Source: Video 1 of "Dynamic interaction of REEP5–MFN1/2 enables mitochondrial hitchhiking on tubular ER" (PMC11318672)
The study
The authors study how the endoplasmic reticulum (ER) and mitochondria contact each other in cultured cells, looking at the ER tubule-shaping protein REEP5 and the mitochondrial outer-membrane proteins mitofusin 1 and 2 (MFN1, MFN2).

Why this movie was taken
In normal cells the ER and mitochondrial networks are too intermingled to tell where each protein sits. Hypotonic medium (5% DMEM in water), a method used to swell organelles into large vesicles, was added during imaging. Live COS-7 cells express mEmerald-REEP5 (green, ER) and HaloTag-MFN1 or HaloTag-MFN2 (red, mitochondria); yellow is where red and green overlap in the image. Two cells are shown, apparently one after the other: the first frame is labelled MFN1 and the last MFN2, so the printed clock probably restarts. Laser-scanning confocal, one frame every 2 or 3 s (which clip has which is not stated), over about 3 min. Scale bar 1 µm. White arrowheads are added by the authors.

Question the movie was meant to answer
How are the REEP5 and MFN1 or MFN2 signals arranged relative to each other when the cells are put in hypotonic medium?

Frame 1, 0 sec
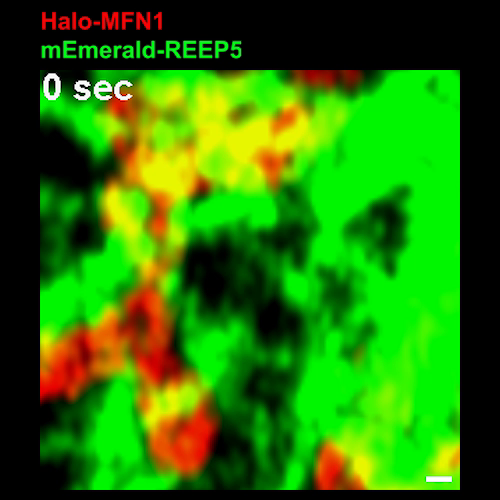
In this COS-7 cell, the ER and mitochondria are still packed so tightly that their membranes cannot be told apart in many places. REEP5 sits in the ER membrane and helps keep tubules curved. Its hairpins were thought to act mainly as wedges in the outer leaflet, but tests on its yeast relative point more to assembly into curved oligomers (PMC10162974). MFN1 is a GTPase of the mitochondrial outer membrane, known from other work to tether neighbouring mitochondria and drive their fusion. The two organelles normally touch at sites where they exchange lipids and calcium. Hypotonic medium should draw water into the cell and its organelles, rounding tubules into vesicles large enough to show whether REEP5 and MFN1 share a patch of membrane or merely lie close together.

Here the ER forms a dense REEP5-rich mass with sparser regions between, and no clear large ER vesicles have formed. MFN1 marks a branching chain of mitochondria, in places as a rim around a dimmer interior, as expected for an outer-membrane protein. Its segments range from about 1.5 to 3 µm wide, so they may be clustered or already slightly swollen. REEP5 coincides with MFN1 along parts of the chain, while other stretches are mostly MFN1. This overlap does not yet establish contact, because the REEP5 signal is near saturation and stacked membranes would blur together.

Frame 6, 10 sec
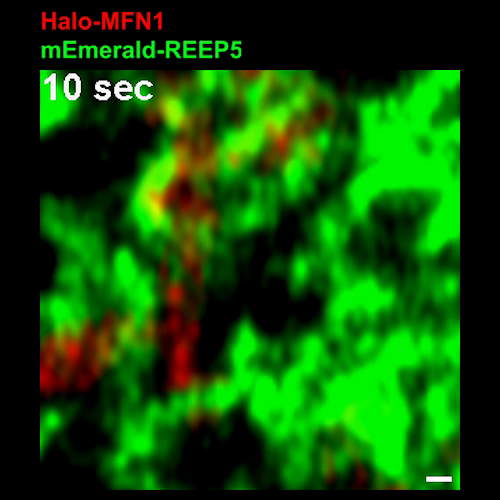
For the first 6 s, the mitochondria and ER keep their arrangement: the branched MFN1 chain holds its shape and width apart from small shifts, with REEP5-rich ER along it, so there is no progressive swelling yet. The cell is then abruptly disturbed. At 8 s much of the chain drops out of view while another large MFN1- and REEP5-positive structure appears nearby. By 10 s that structure has gone and the chain is back in roughly its old position, but thinner and dimmer.

Mitochondria could hardly be dismantled and rebuilt in 2 s, so the cell probably moved through the focal plane, perhaps as hypotonic medium was added. MFN1 and REEP5 dim together, which also fits defocus better than loss of either protein. The thinner chain and more open ER therefore cannot be read as mitochondrial constriction or ER breakup. Neither organelle has formed clear large vesicles, and less REEP5–MFN1 overlap here does not show that contacts have separated.

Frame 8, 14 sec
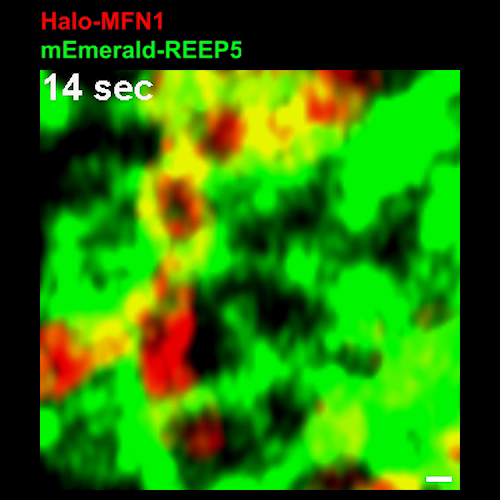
The mitochondria and ER come through the disturbance largely intact. MFN1 and REEP5 fade together further at 12 s, then both return strongly by 14 s, with the branched mitochondrial chain in nearly its old place. Neither protein could be lost and remade in 2 s, so this recovery supports the earlier reading that the cell moved out of focus and back.

MFN1 now outlines a rounded profile in the upper chain, about 2.7 µm wide with a dim interior, and REEP5 wraps much of its outside, overlapping MFN1 in an outer band. The chain's own lower end, as bright as the rest before the disturbance, is now dim and looks almost like a separate round mitochondrion, probably because it lies slightly out of focus. Water entry may be starting to round these organelles, but parts of the chain were already about this wide at the start, and the focal plane may differ. The ER looks coarser, in broad REEP5-rich patches, without clear hollow vesicles.

REEP5–MFN1 overlap has returned with the signal, so it cannot be taken as new contacts forming. The middle of the chain remains mostly MFN1, showing that overlap is uneven along the mitochondria.

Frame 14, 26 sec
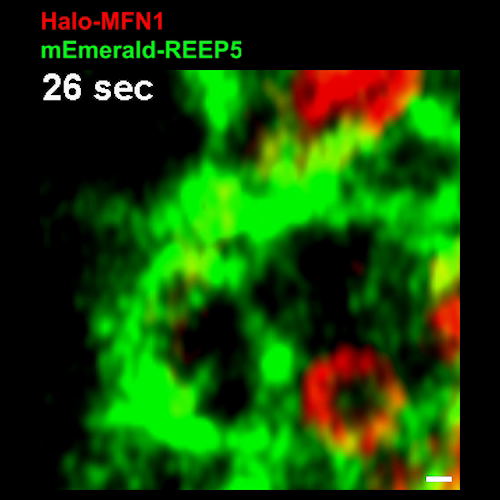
The branched mitochondrion is beginning to round up. Between 14 and 24 s the upper part of the chain widens modestly, from about 2.7 to 3.4 µm, the narrow stretch below it goes from about 2 to 3 µm, and dim space opens inside a continuous MFN1 rim. The side arm draws in by at least 1 µm over 20–24 s, so the branch point broadens into a triangle. Water entering a branched tube would fill out its necks and side arms in this way, and the gradual change is better evidence for water entry than the earlier one-frame jumps. The sectioned area hardly grows, so this is mostly a change of shape. MFN1 and REEP5 overlap along much of the upper rim. Meanwhile, the spaces between REEP5-rich ER widen; whether they are swollen ER lumen or diluted cytosol is unclear.

At 26 s the chain abruptly drops out and an MFN1 ring about 4 µm wide appears elsewhere. A vesicle that size probably did not form in 2 s; more likely the cell moved again, bringing an already rounded mitochondrion into view. REEP5 overlaps mainly its lower and outer edge, leaving much of the ring mostly MFN1, so the association is patchy.

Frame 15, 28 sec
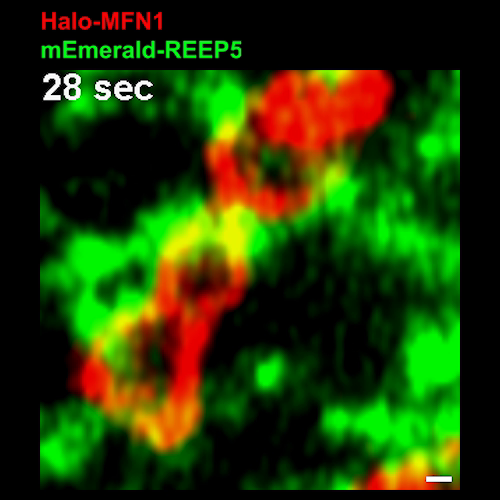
The mitochondrial chain is back in view after the one-frame jump, which supports movement of the cell rather than dismantling of mitochondria. It now reads as a string of swollen compartments, each with an MFN1 rim around a dim interior, roughly 3–5 µm across and wider than the earlier segments. This fits continued water entry, although a different focal plane could contribute. The compartments could be bulges of one mitochondrion or separate mitochondria pressed together; MFN1 at their junctions does not show fusion.

The open profiles make the REEP5 pattern clearer. REEP5 overlaps MFN1 strongly at the junction between the upper two compartments and along the lower compartment's side facing dense ER. The opposite wall, facing REEP5-poor space, is mostly MFN1. The lower tip also overlaps although little bulk ER surrounds it, so a thin ER sheet or tubule probably hugs the outer membrane there. REEP5 thus follows the mitochondrial surface in patches, consistent with local contacts but not proof of protein binding.

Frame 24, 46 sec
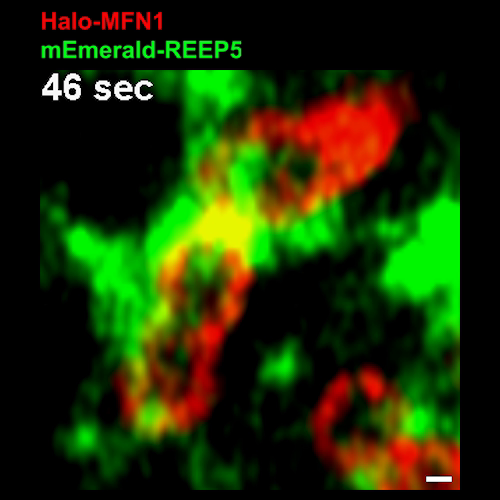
The ER is reorganizing more clearly than the mitochondria are swelling. REEP5 gathers into fewer, brighter masses as the fine ER between them thins out. One mass, across the clear space from the chain, builds up over several frames to at least 3 µm across. It could be clustered ER or the wall of a swollen vesicle seen face-on, since its saturated signal shows no hollow lumen.

The mitochondrial chain does not keep widening. Its lower compartment narrows by 32 s and is partly reopened at 46 s, at under 4 µm, so focus accounts for some of its apparent width. A separate MFN1 ring fades in from about 36–38 s, roughly where the 4 µm ring flashed into view at 26 s, and is about 3 µm wide by 46 s. It is probably the same mitochondrion drifting back into the focal plane already rounded, not one swelling anew.

REEP5–MFN1 overlap persists throughout at the junction between the upper and lower compartments, despite these shape changes. This suggests a stable ER–mitochondria association there, though stacked membranes could contribute. The ring's free wall remains mostly MFN1, with REEP5 near its ER-facing side.

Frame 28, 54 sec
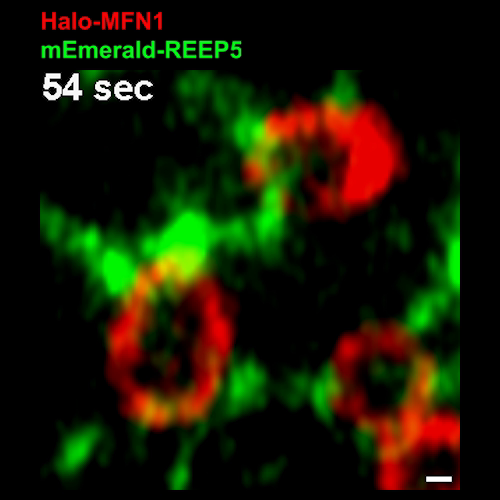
The mitochondria are now rounding into separate vesicles, which supports osmotic swelling. The lower compartment goes from about 3 to nearly 5 µm wide while becoming slightly shorter, and its patchy interior opens into one dim space inside an MFN1 rim. Water filling an elongated organelle would produce this change.

The upper compartment also rounds, and between 48 and 50 s it parts from the lower one. The break could be fission, but two touching mitochondria drawing apart, or a link leaving the focal plane, would look the same.

Separation clarifies the overlap at the old junction, which my last note treated as one stable site. Its broad REEP5–MFN1 zone shrinks to a cap on the lower mitochondrion, while REEP5-positive ER still spans toward the upper one. REEP5 also overlaps the upper rim on its ER-facing side, whereas the MFN1-rich opposite side has little. This favours local ER attachment over general mixing. Meanwhile, the ER thins into patches and strands without clear hollow vesicles, and the large mass to the right largely leaves view.

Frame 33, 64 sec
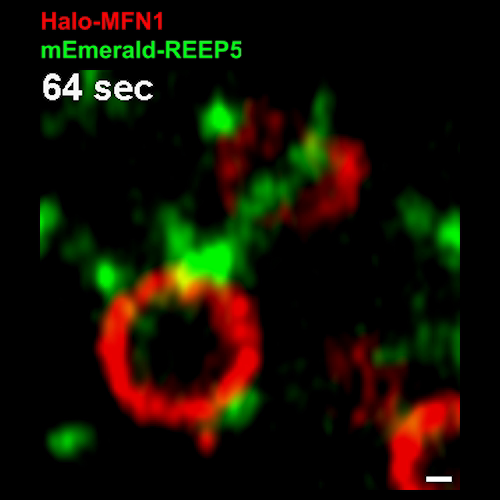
The lower mitochondrion inflates into a nearly spherical vesicle. Its MFN1 rim goes from about 5 by 7 µm to just over 6 µm across both ways, mostly by 60 s, and its interior clears. Because it widens while shortening slightly, its cut outline lengthens by only about a tenth while the area inside grows by over a fifth. Slack outer membrane could supply much of this. If the organelle is as deep as it is wide, however, its whole surface would have grown by more than a third, so folds or parts above and below this plane must have contributed.

The rounder surface exposes where ER is attached. REEP5 overlaps MFN1 in a persistent but shifting cap at the old junction, weakly on the upper shoulder, and at a small spot on the lower side. That lower spot is where an ER strand reached toward the smaller mitochondrion at 56–58 s. By 64 s the strand is lost, but REEP5 remains at the rim, suggesting local anchoring. The overlap at the lower tip has faded, so not every patch is stable.

The upper and smaller mitochondria dim, probably as they leave focus. A REEP5 strand now crosses the upper one, likely over or under it.

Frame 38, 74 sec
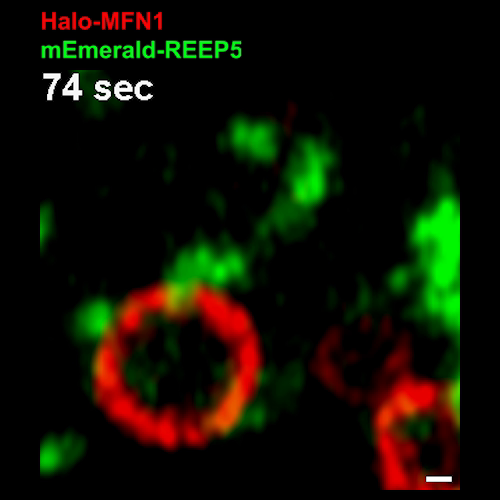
The large mitochondrion has nearly stopped swelling: its MFN1 rim stays round and just over 6 µm across. Water entry has probably slowed, or the outer membrane's slack is nearly used up.

This steadier surface makes the ER patches easier to follow. REEP5 overlaps MFN1 at the old junction throughout, while the lower patch spreads along roughly 2 µm of rim from 66 to 70 s, then mostly abuts the rim and overlaps it weakly at 72–74 s. ER therefore holds on at the same two regions while remodelling or shifting depth within them. MFN1 is not consistently enriched there, and is clearly dimmer under the cap at 74 s. ER on the upper shoulder mostly abuts the rim, with little overlap.

The upper mitochondrion's MFN1 vanishes by about 70 s while the REEP5 strand remains, supporting the idea that they lay at different depths. The strand then thins between a cap-side mass and distal patches. REEP5 also overlaps MFN1 where the neighbouring ring meets a fainter mitochondrion, strongest at 66–70 s.

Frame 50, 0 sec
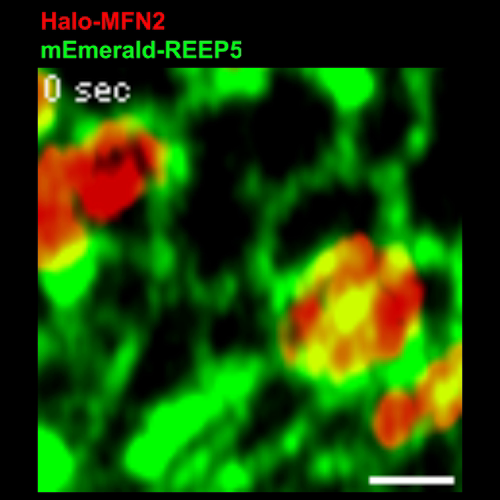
In the last seconds of the MFN1 clip, ER stays attached to the fully rounded mitochondrion while its contact regions move closer together. From 74 to 80 s their separation around the rim falls from about 130° to 90°, each centre moving roughly 1.2 µm toward the other, which in-plane rotation of the mitochondrion cannot explain. The upper change looks more like a handover than a slide: at 76 s two ER prongs stand over the old junction and one overlaps MFN1, and by 78–80 s that overlap weakens while the other, now a bright mass, meets the rim. The lower patch advances at 76 s and becomes compact and bright by 80 s, where MFN1 is also brighter than the rim average, although ER-free rim elsewhere is as bright. ER remodelling, sliding or a small tilt could each contribute. The authors' arrowhead marks this side.

The MFN2 clip starts a different cell at higher magnification, so its smaller mitochondria have not shrunk. The ER still forms a tubular mesh with some saturated masses. The largest mitochondrion, about 1.7 µm across, shows REEP5–MFN2 overlap even over its centre, where ER above or below could contribute. Another mitochondrion is mostly MFN2, overlapping REEP5 at its ER-facing edge. Swelling should help distinguish stacking from contact.

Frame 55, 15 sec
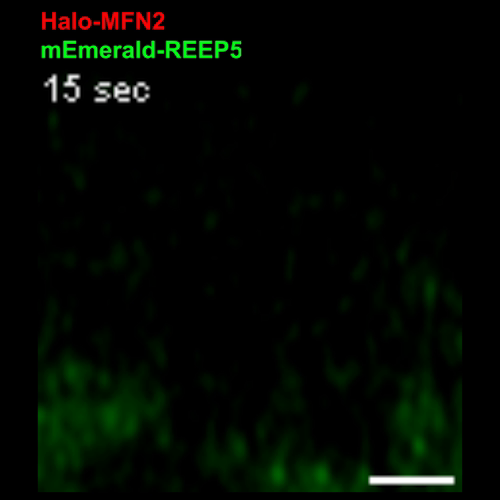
Until 12 s this cell behaves as if the osmotic shock has not yet reached it: the largest MFN2-positive mitochondrion stays about 1.7 µm across and the ER keeps its tubular mesh. The ER is far from still, though. A REEP5-rich mass appears to travel about 2 µm along the left mitochondrion in 9 s, from its lower end to its upper shoulder, a pace compatible with ER moving along microtubules. The band overlapping MFN2 follows it up the flank but is almost gone by 9 s, so this contact is brief, or partly blur from a very bright neighbour.

In contrast, REEP5 persists over the centre of the largest mitochondrion and narrows to a strip. A tubule crossing above or below it, perhaps in a groove, would look like this.

At 15 s MFN2 disappears and only faint REEP5 remains. Both proteins cannot plausibly be lost in 3 s, so the cell probably left focus, perhaps as hypotonic medium was added; rupture or detachment remains possible until the signal returns.

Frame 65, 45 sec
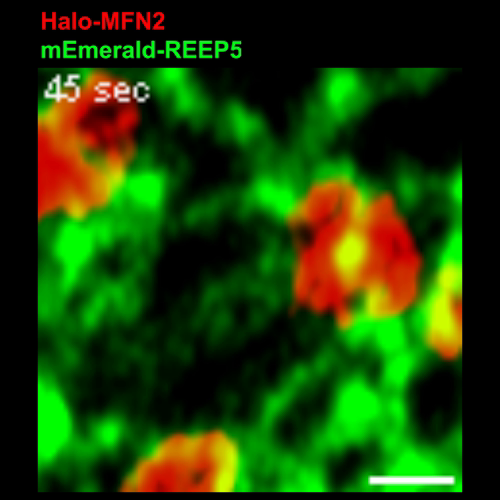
The cell swings in and out of focus and returns with its organelles largely intact. After the loss at 15 s, both proteins come back partly at 18 s, vanish from 21 to 27 s, come back partly at 30 s, and are nearly absent from 33 to 42 s apart from faint ER at 36 s, before recovering strongly at 45 s. Loss and remaking of both proteins three times within 30 s is implausible, so the rupture or detachment I left open at 15 s is now unlikely.

The largest mitochondrion, about 1.5 by 1.8 µm, has not clearly swollen. It now looks two-lobed, as it already did in the brief return at 18 s, and REEP5 overlaps MFN2 in a compact central spot, in the upper cleft and at the lower edge, where bright ER adjoins it. This supports an ER tubule lying in a groove, or ER between two touching mitochondria; stacking is still possible. In other cells, ER tubules mark division sites, but no division is seen here.

Neighbouring mitochondria overlap REEP5 mainly along their ER-facing edges. The ER has thick strands and bright masses, without clear hollow vesicles.

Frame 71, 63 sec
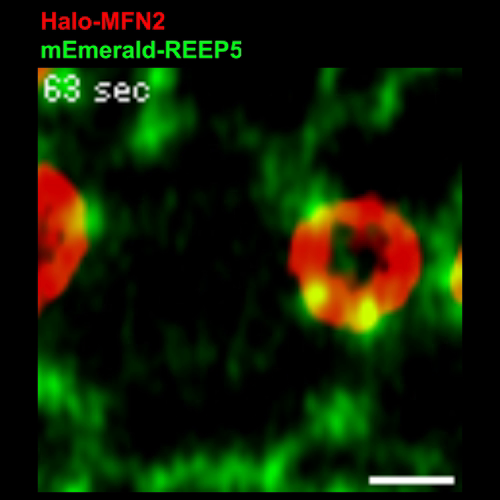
The largest mitochondrion reorganizes without growing. Its two lobes persist to 48 s, then from 51 to 54 s its centre clears, leaving a round MFN2 rim still about 1.6 µm across. Water entry probably rounds the outer membrane into a vesicle, though a shift in focal depth or a doughnut-shaped mitochondrion, known from stressed cells, would look similar. The lobes do not separate, which weakens my 45 s idea of two touching mitochondria.

REEP5 shifts from a central spot to discrete rim patches: the lower-left one persists from 54 s, the bottom one fades at 60 s and returns bright, and another faces ER at the upper left. MFN2 continues between them, favouring local ER attachment over mixing.

At the left mitochondrion, the ER strand leading to its edge fades after 57 s, yet a REEP5 spot remains on the rim as the mitochondrion slides past, suggesting tethering. The surrounding ER thins while MFN2 stays bright, so whole-cell defocus is unlikely, but ER at another depth is possible.

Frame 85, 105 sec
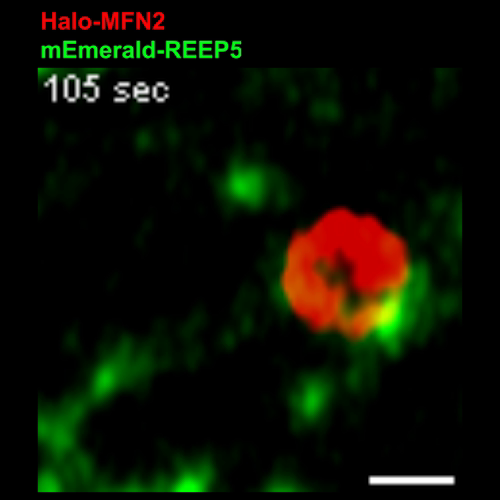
The ER network around the largest mitochondrion breaks up or leaves this depth, yet one ER contact survives. Of the three REEP5 patches at 63 s, the lower-left and upper-left ones are almost gone by 69 s, and the upper-left ER mass then draws away, leaving a clear gap. The bottom patch is the exception. At 72–75 s a bright ER tubule runs from it into the surrounding network, but by 81 s the tubule is broken or out of plane, leaving an isolated mass beyond the rim. The patch weakens to a small spot at 84 s, spreads along the lower-right rim by 90–99 s, then contracts to a compact site at 105 s, with much of its REEP5 just outside the MFN2 rim.

This patch stays with the mitochondrion as it drifts down and partly back, while ER elsewhere thins into isolated masses, which favours a remodelling tether over chance stacking. Whether MFN2 is concentrated there cannot be judged, because nearly the whole rim is at the top of the display range.

The mitochondrion remains about 1.5–1.6 µm across, so it is rounded but not inflating. Its dim centre narrows as MFN2 fills in from above, probably through tilt or a focal plane nearer its surface.

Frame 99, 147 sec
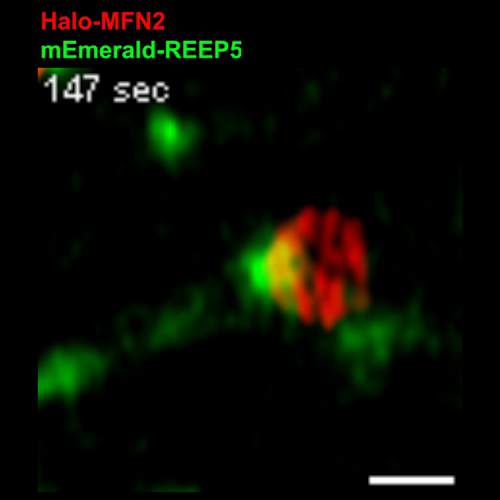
The ER builds a second strong contact on the flank opposite its long-lived one, which weakens. The lower-right REEP5 patch holds to 132 s, varying between overlapping the MFN2 rim and mostly abutting it. Its overlap is weak by 141 s, and at 147 s only diffuse ER lies beside the rim.

On the opposite flank, faint overlap is present from 120 s and clear by 141 s. At 144 s an ER mass appears just outside it, as the mass near the upper shoulder disappears, and the overlap becomes a strong REEP5–MFN2 cap. Both sites coexist at 141 s, so rotation of one patch with the mitochondrion cannot explain the change. The shoulder mass probably moved onto this flank, joining the faint strand that leads to it, though ER entering focus is possible.

The mitochondrion does not swell. It looks narrower at 147 s, about 1.2 by 1.4 µm. Its MFN2 dims and streaks over most of the rim but stays bright under the new cap. That could be local concentration of MFN2, or a tilt that keeps only this side in focus; fragmentation is less likely.

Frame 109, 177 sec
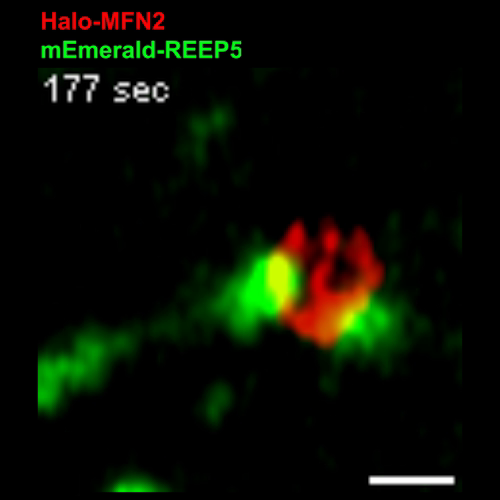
The ER now holds the mitochondrion on two sides. The left REEP5–MFN2 cap persists throughout and strengthens from 168 s, while the ER mass outside it enlarges by 177 s; the authors' arrowhead marks this cap. The lower-right ER stays close by, mostly abuts the rim to 162 s, overlaps MFN2 at 165–168 s, weakens at 171–174 s and overlaps strongly again at 177 s. This favours an ER element repeatedly re-engaging the same region, perhaps through lasting tethers, though small changes in depth could make the overlap flicker.

The outer membrane is intact: MFN2 forms a nearly complete ring at 162–171 s, so the streaks before and after probably reflect tilt, focus or weak signal. The mitochondrion stays about 1.3–1.5 µm across, without further swelling. MFN2 extends around the rim while REEP5 overlaps only where ER adjoins it, consistent with local contacts. MFN2 is brighter at the ER-covered rim than elsewhere at 159 and 177 s, but about equal at 156 and 162–165 s, so enrichment is possible but not consistent. Confocal overlap cannot show that the two proteins bind.

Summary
REEP5 marks ER and MFN1 or MFN2 the mitochondrial outer membrane. Hypotonic medium draws in water, simplifying the crowded networks so that attached membranes can be seen. In the MFN1 cell, a branched mitochondrial chain amid dense ER (0 s) filled out its necks, drew in a side arm and opened into compartments by 28 s, though jumps in focus exaggerated some changes. Neighbouring compartments parted at 48–50 s, and the lower one rounded into a vesicle just over 6 µm across by 64 s, then held its size, probably because slack membrane was used up or water entry slowed. The ER thinned into patches and strands, some of which stayed on the rim while remodelling.

In the MFN2 cell, both signals faded and returned several times between 15 and 45 s, through defocus. The main mitochondrion cleared into a ring by 54 s but stayed about 1.2–1.7 µm across. Surrounding ER broke up or left the focal plane, while individual contacts weakened, returned or appeared, leaving REEP5 on two sides at 177 s. Neither cell forms clear hollow ER vesicles here; in a second movie of the same experiment they appear later in the treatment.

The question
After hypotonic treatment, MFN1 and MFN2 run around most of the mitochondrial rim, while REEP5 overlaps them only in discrete patches where ER adjoins it. For MFN1 this is clearest at 64–80 s: at 80 s REEP5 overlaps at the top and lower side, with mostly MFN1 between, and the authors' arrowhead marks that side. For MFN2, 54–63 s and 162–177 s show it best, with two overlap sites at 177 s, one marked by the authors. Early frames (MFN1 0 s, MFN2 45 s) are too crowded. The movie answers the arrangement question fairly clearly, but only partly shows what it means: confocal overlap cannot prove binding, or that either mitofusin holds the ER there.

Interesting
1. ER contacts change place while ER stays on the mitochondrion. At 74–80 s the two REEP5 patches on the MFN1 vesicle came about 40° closer together, which in-plane rotation cannot explain; one seems to pass contact between two ER prongs, the other to advance along the rim. Tethers may be mobile, or quickly exchanged. Moderately sure of the approach, less of the mechanism; fast volumetric imaging with a second tether marker, with and without microtubules, would test it.

2. Whether mitofusin gathers under the REEP5 patches is undecided. MFN1 is dimmer than average under the upper patch at 74 s but brighter under the lower one at 80 s, where some ER-free rim is equally bright. Most MFN2 rims are at the top of the display range until 147 s, after which MFN2 is brighter under ER in some frames and not in others. Contacts may need only a small fraction of the mitofusin, or focus may hide a modest enrichment. Low confidence, because both proteins are tagged and expressed. Endogenous tagging, unsaturated rim profiles and MFN1/MFN2 knockouts with rescue would test it.

3. The MFN1 compartments parted at a REEP5-rich junction (48–50 s), and ER remained on the lower side and spanned toward the upper. This could be ER-associated fission, or touching mitochondria drawing apart. Low confidence; a matrix marker with photoactivation to test continuity, plus DRP1 imaging, would distinguish them.

